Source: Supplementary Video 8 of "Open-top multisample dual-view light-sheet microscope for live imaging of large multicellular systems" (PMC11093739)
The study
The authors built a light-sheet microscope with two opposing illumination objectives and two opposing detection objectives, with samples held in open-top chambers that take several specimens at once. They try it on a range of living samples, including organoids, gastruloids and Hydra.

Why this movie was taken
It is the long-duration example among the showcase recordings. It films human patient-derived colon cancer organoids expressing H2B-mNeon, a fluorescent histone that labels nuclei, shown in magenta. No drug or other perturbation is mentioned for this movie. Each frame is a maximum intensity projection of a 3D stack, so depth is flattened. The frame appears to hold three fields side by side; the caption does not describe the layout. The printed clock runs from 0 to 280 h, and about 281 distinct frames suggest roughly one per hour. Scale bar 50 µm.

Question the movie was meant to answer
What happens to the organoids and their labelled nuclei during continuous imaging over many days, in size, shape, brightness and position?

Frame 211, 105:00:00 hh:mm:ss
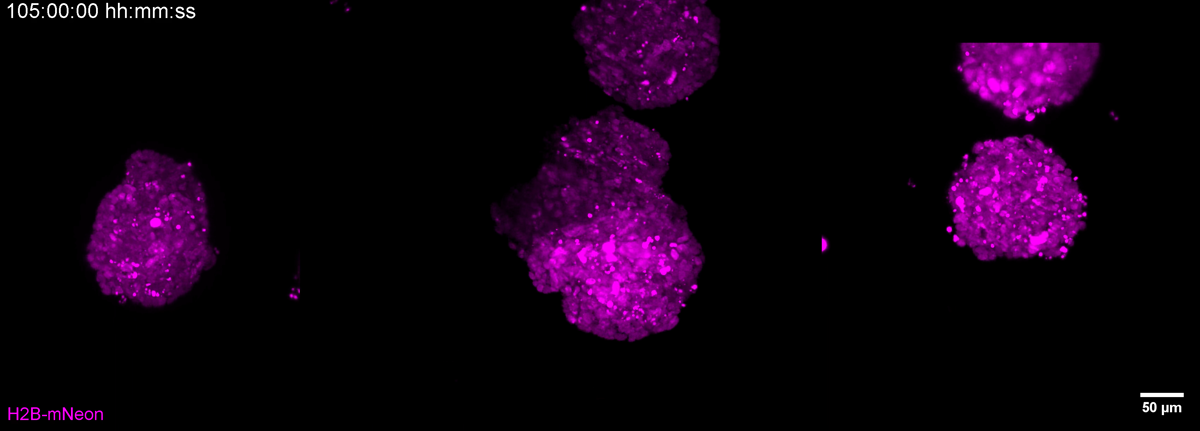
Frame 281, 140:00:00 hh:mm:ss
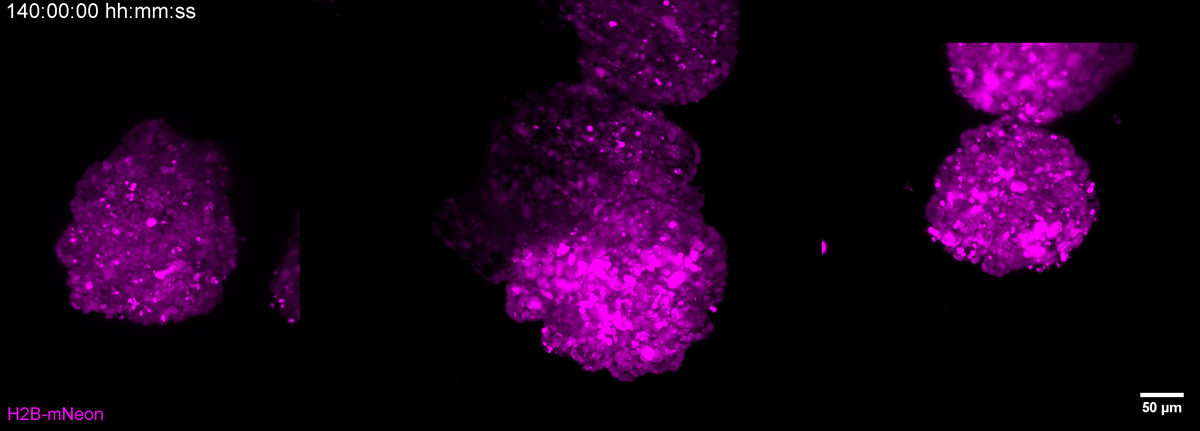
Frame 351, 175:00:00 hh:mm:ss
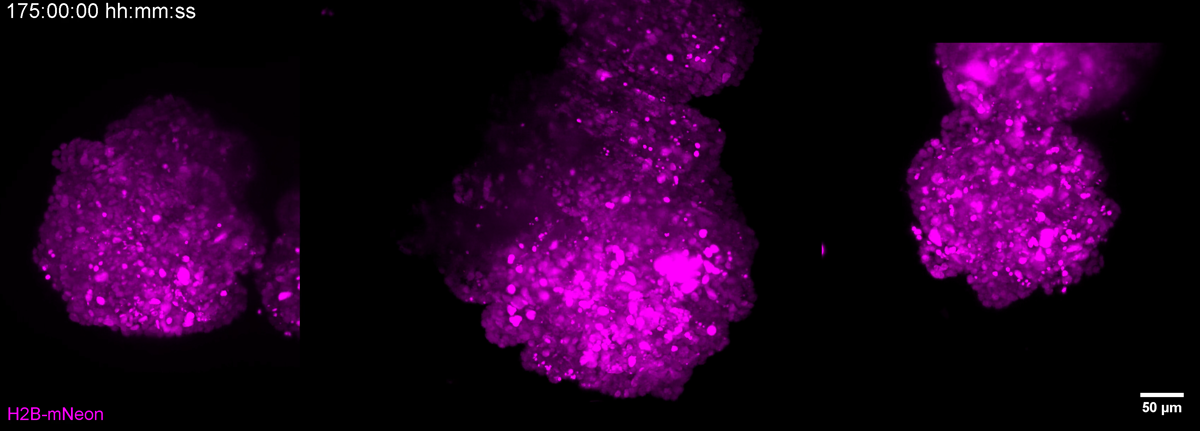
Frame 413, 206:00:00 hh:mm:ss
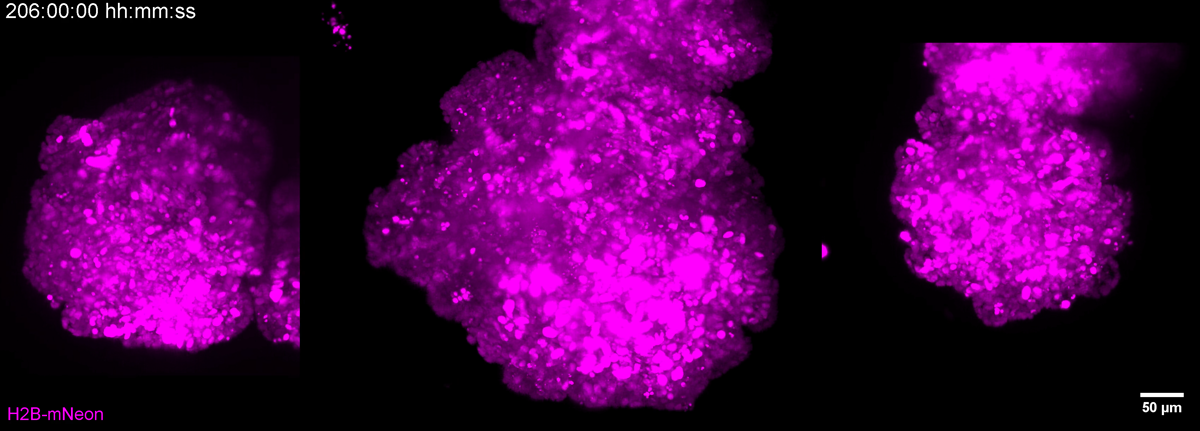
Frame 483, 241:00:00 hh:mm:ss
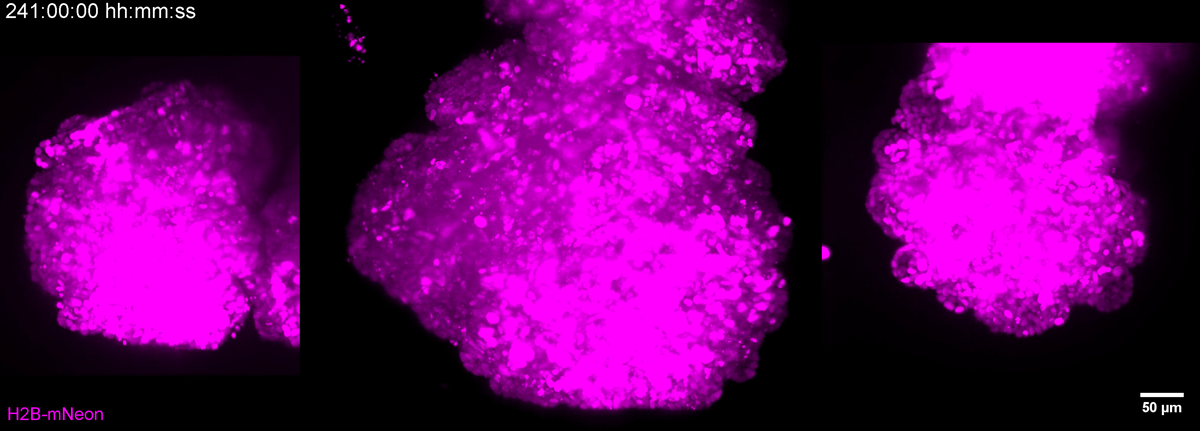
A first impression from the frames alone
Separate organoids swell together, twice, in about 1.5 h each. The frames, as measured in the notes, show projected area jumping about 13–16% and later 5–8% in every field, far faster than growth. H2B-mNeon dimmed by about a tenth at the first step. If swelling is isotropic, 13–16% in area means roughly 20–25% in volume, too fast for division. Synchrony across fields points to a shared cause. The isolated organoid had been shrinking before the second step, which fits slow concentration of the medium followed by refill or exchange. If so, the tumour epithelium acts as an osmometer and reveals an unreported event. Loss of compressive gel stress, or a change of focus or refractive index, could also explain it.

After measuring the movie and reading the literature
Organoids swell abruptly, probably when medium is renewed
Three of three measured colon cancer organoids swelled together within about an hour and a half, clearly on two occasions and less clearly on two more, most likely when somebody replaced the culture medium, although no record of the replacement was available to prove it.

The cause is untested: no feeding log, osmolality, temperature record or depth data could be examined. The swelling itself is seen. Three of three measured colon cancer organoids, one per field, gain 12-16% in projected area at 77-79.5 h and 5-7.5% at 240.5-243 h, against usual growth of about 1.2% per three frames. Fixed thresholds agree on the first step, and texture inside the organoids expands 5.8-6.9% at the last, with controls below 1%.

Two smaller shared rises, near 112.5 and 173 h, were not in the first reader's list. I hold them less firmly. The former comes with a brightness rise; the latter is no larger than several shared rises during early, noisy growth.

At the first step magnification is excluded in one field: specks keep their spacing within 0.4% while the organoid's linear size grows about 6%. Other fields and steps were not tested that way. Brightness falls while area rises at steps 1 and 4, against a gain change, but it does not fall at the other two.

The supplement states that medium was renewed every 48 hours after the first four days. The "unreported event" is therefore probably routine feeding. Evaporation is known to concentrate small volumes, and exchange reverses it. Two of two salivary organoids in another movie enlarge together by 5-6% and dim.

Several measurements do not help this reading. The rises are 35, 60.5 and 68 h apart. Slow shrinkage beforehand, which the reader offered as a sign of concentration, holds for one organoid before one step; the others were growing. A texture proxy showed no nuclear enlargement. Flow at step 1 matches the outline in only one of three fields. Video 7, with one organoid, cannot test synchrony, and Video 1 shows no shared rise of 5%. Fresh nutrients or relief of gel stress could act instead of, or with, water uptake.

The source gives the renewal protocol but, in the parts read, neither mentions nor plots the steps. The nearest paper opened, a review of osmolality in culture, describes the proposed mechanism; osmotic volume change in tumour spheroids is also known. Limited searches found no description of such steps in an organoid movie. The use is a caution: a size curve may contain a feeding step worth about half a day of growth, as step 1 here would be.

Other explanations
1. Magnification, focus or refractive-index change: ~3%. Against at step 1, right field: speck spacing +0.4% against ~6%. Not tested this way at the other three steps or in the other fields.
2. Brightness or threshold change: ~2% for steps 1 and 4, where brightness fell while area rose; ~20% as a contributor to steps 2 and 3.
3. Gel softening or loss of gel stress at exchange: ~12% as main driver. Specks moved about 1 px at step 1 and one cluster about 3 px at step 4; local stress was not measured.
4. Fresh nutrients or growth factors rather than osmosis: ~15%. Speed favours water flow, but the pixels cannot separate the two.
5. Temperature or CO2 excursion: ~6%. No log; a lasting rise argues against a short excursion.
6. Missing time at a pause in acquisition: ~5%. At about 1%/h, 11-15 h would be needed for step 1; spread over about three frames and dimming argue against it.
Rivals 3 and 4 can accompany an exchange, so the figures do not sum to 100%.

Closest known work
PMC13448973 (passages opened), nearest: review saying small-volume evaporation adds ~20-30 mOsm/kg over about 6 days, that only dilution or exchange reverses the rise, and that hypo-osmolality swells cells. Same proposed mechanism; no organoid movie.
PMC8064746 (opened): commentary on osmotic compression reducing tumour spheroid volume; opposite direction, imposed dextran.
PMC11093739 (opened): the source; renewal protocol and deliberate NaCl, PGE and forskolin tests on intestinal organoids.
PMC7708487 (passages opened): model of cell volume in tumour spheroids; different question.
PMC8064752 and PMC6771309 (abstract openings only): compression of aggregates; nuclear volume as pressure gauge.
Left as new: only the description of shared size steps in these two movies and their likely link to feeding.

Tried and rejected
Flow strain at step 1: not relied on, since the same fit gives a false 11% at the 70 h brightness jump. Texture width as a proxy for nuclear size: left 2.31 to 2.21, middle 2.33 to 2.37, right 2.60 to 2.49 px, so it does not show nuclear enlargement and two of three go the other way. Middle-field rise at frames 353-358: not shared. First boxes missed or clipped specks; redone for step 1 only. A check failed and was rerun as a check. Corrected from my first version: Video 7 is inconclusive, not a clean negative, and the salivary step is frames 138-140.

